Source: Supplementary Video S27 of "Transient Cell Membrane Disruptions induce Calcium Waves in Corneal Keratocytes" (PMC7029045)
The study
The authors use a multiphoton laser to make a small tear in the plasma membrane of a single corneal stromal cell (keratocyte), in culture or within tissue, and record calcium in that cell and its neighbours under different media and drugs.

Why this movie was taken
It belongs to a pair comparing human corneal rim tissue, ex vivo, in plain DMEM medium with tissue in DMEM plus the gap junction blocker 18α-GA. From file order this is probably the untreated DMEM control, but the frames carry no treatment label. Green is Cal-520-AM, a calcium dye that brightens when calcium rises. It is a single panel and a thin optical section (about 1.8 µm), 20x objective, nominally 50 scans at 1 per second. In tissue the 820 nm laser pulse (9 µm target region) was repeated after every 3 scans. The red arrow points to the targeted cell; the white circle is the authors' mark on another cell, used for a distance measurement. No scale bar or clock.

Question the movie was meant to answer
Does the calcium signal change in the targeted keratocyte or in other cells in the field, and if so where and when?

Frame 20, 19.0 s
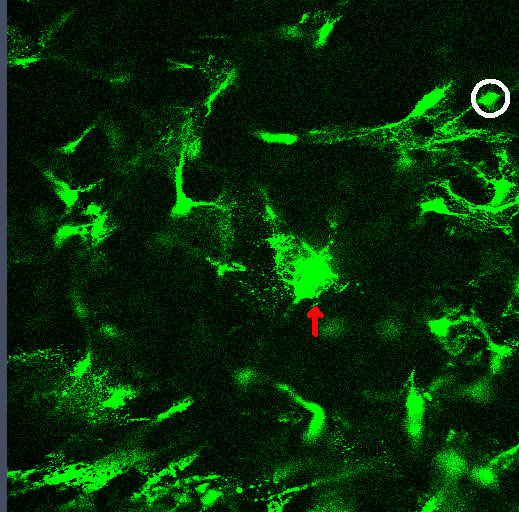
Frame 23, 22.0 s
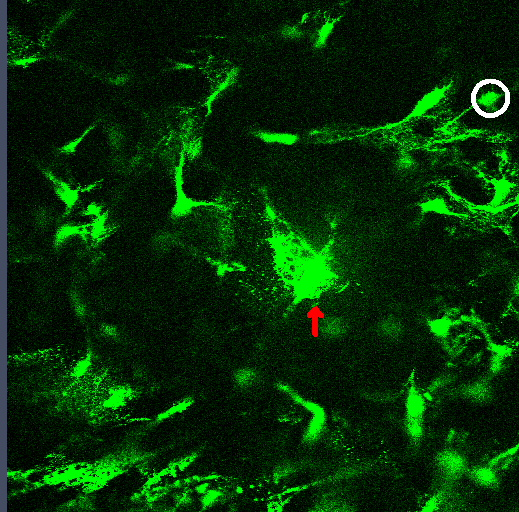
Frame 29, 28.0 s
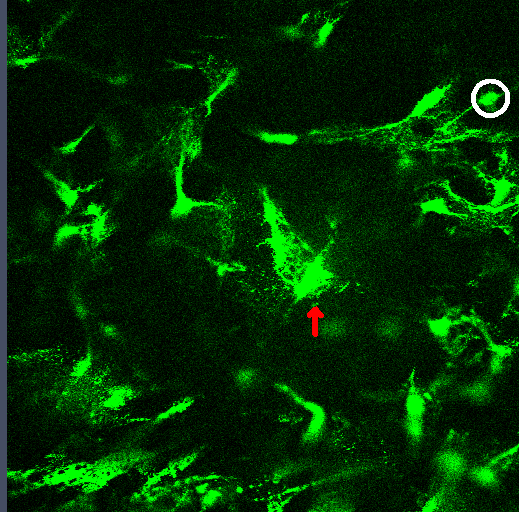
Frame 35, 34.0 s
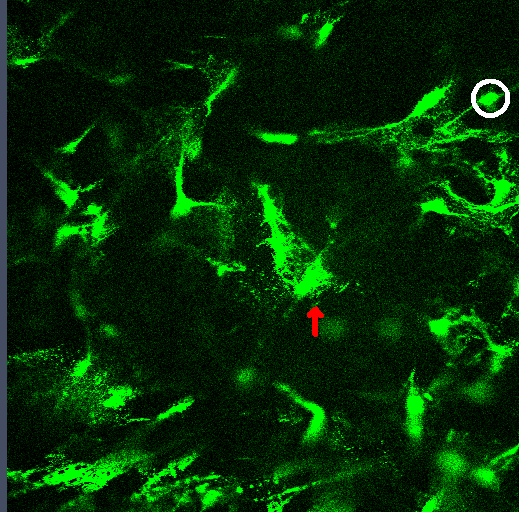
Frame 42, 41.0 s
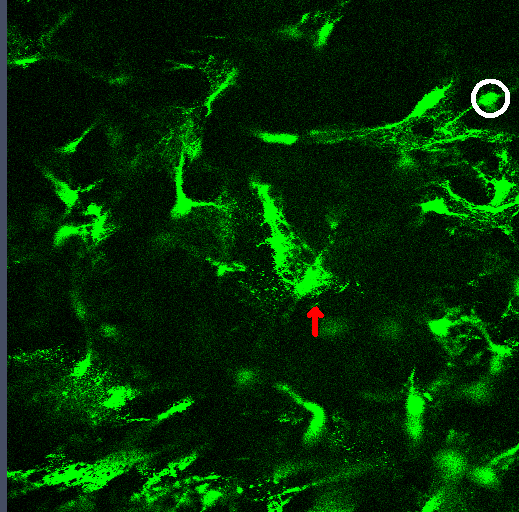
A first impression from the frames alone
Cytosolic dye appears to spill into the stroma, yet no separate neighbour answers. Frames: after the flood at 19 s a faint haze spreads more than a cell length and fades, while separate neighbours show no clear step up to 49 s. Inference: the haze is Cal-520 that escaped through the tear and bound extracellular calcium. Established knowledge: ATP is a small cytosolic molecule, so a tear that passes the dye should pass ATP too. The wound would then have released a possible messenger without a visible response. ATP may be degraded or diluted, neighbours may lack competent receptors, their bright bodies may hide a rise, or responders may lie out of plane. If a blocker was present, the result may also differ.

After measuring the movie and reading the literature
Wounded corneal cell spills dye; neighbours show no jump
In one movie of human corneal tissue, a laser-torn cell leaks a fluorescent cloud, probably its calcium dye, for roughly 100 µm, while none of 41 measured patches of other cells brightens by more than a quarter, although weaker or hidden responses cannot be excluded.

What could not be tested comes first: nothing here identifies the leaked material, measures ATP, or tests neighbour receptors. Rises below 25% and saturated cell bodies were not adequately tested either.

A membrane tear is a two-way leak: calcium enters and small cytosolic molecules leave. This movie shows what looks like the second half. Background around the target is flat until frame 19. Near rings then brighten, distant rings follow several frames later, and near rings fade while far ones still rise. The cloud widens three- to fourfold and reaches all quadrants, unevenly. Glow from a saturated cell would keep its shape. The target core ends dimmer than it began. Clouds also appear in 5 of 5 other tissue movies, weakly in two. Prolonged release, not one clean burst, fits the fitted mass. The cloud in nominally calcium-free S11 is no dimmer than in S12, so it cannot be read as an extracellular calcium reporter.

Do neighbours answer? Four of 601 tiles jump by more than a quarter, all on an arm joined to the target; none of the other 597 does, nor do any of 41 segments. Planted 25% jumps were recovered in 87% of tiles, 10% jumps in only 38%, and near-saturated tiles were blind. Several segments creep up 12-24% while others fall. So 'no large jump' is supported; 'no response' is not. The arm may be a process or a coupled neighbour.

The source marks the circled cell as the farthest affected. Its brightness climbs from frame 1 and slows after frame 20. Pre-wound slope predicts later change across the field (r=0.68), which favours drift. Against that, its slope is among the steepest 2%, a small one-frame rise occurs at frame 20, and laser pulses ran from the first scans. The movie therefore does not demonstrate a wound-timed response there, but does not exclude one. All five circled cells in the other movies rise by over half, so this criticism concerns one trial, not the group means.

In four of six movies the cloud spreads mainly across laser boundaries. Unshown pulse time is likely, bleaching possible; the clock is uncertain.

Dye loss and ATP signalling after wounding are known, and apyrase was not tested in rim tissue. What remains new is small: one stromal trial with a visible spill and no large jump in separate tiles. Lower gain, volumetric imaging and an ATP sensor would decide it.

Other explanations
1) Optical glow (about 5%). Against: late far-ring rise and widening while the source dims.
2) Out-of-focus processes brightening (about 4%). Against: smooth spread in all quadrants; for: quadrants are uneven.
3) Laser photoproduct or autofluorescence (about 3%). Against: pulses ran from the start but haze began at frame 20.
4) Neighbours responded weakly or hidden (about 25%). For: near-saturated tiles are blind, 10% steps are found in only 38%, some segments rise 12-24%. Against: none of 597 tiles passes 25%; the same detector finds distant responders in S13 and S12.
5) Circled cell truly responded (about 15%). For: late brightness is 21-22% up; +4.4 in one frame at frame 20; its pre-wound slope is in the steepest 2% of tiles, and only 40% of tiles rise, so drift would have to be local. Laser pulses ran from the first scans, so a slow response to early sub-visible damage could look like this. Against: the ramp precedes the flood, does not steepen, and pre-wound slope predicts later change across 582 tiles (r=0.68).
6) The bright arm is a separate coupled neighbour. For: it fills in order, middle by about frame 26, tip about frames 36-42, and stays bright. Against: it looks continuous with the target. Cannot tell; if separate, the title claim fails at contact range.

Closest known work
Nearest opened: PMC5769656 (passages): wounded MDCK cells lose dye, used to time resealing, and neighbours respond through ATP. Same: dye loss on wounding, candidate ATP signal. Differs: monolayer, neighbours answer, dye followed inside the cell.
PMC7029045 (source, opened): same movie; wave claimed, haze not described in passages read.
PMC11023258 (passages): same group, corneal epithelium, waves insensitive to apyrase; no dye cloud in passages returned.
PMC13738708 (abstract text): endothelial laser injury, ATP-dependent spread to about 197 µm; neighbours respond.
PMC7895973 (passages): laser wound closure and calcium modelling; no outside dye in passages returned.
PMC3391900 (passages): riboflavin diffusion in pig stroma, 33-46 µm2/s; yardstick only.
PMC4686426 (search snippet only): paracrine wound calcium gradients.
Left as new: the visible cloud in human stroma with no >25% jump in separate tiles, in one movie.

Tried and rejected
Optical glow: rejected (widening, delayed far rings). Lateral drift: too small. Slow axial or tissue drift: not excluded. Gap junction blocker: excluded by legend. Calcium-binding of haze (S11 vs S12): did not support it. Hidden pulse time as a general rule: seen in S27, S28, S14, S12, not in S13 or S11; pulse bleaching near the centre could also flatten profiles, so the true duration is unknown. With riboflavin's 33-46 µm2/s a three-scan cycle in S27 would last about 6-9 s (rough inference). Not run: S11 in the tile detector, a drift-corrected test of rises below 25%, apyrase culture movies, Fig 4 (limits reached).

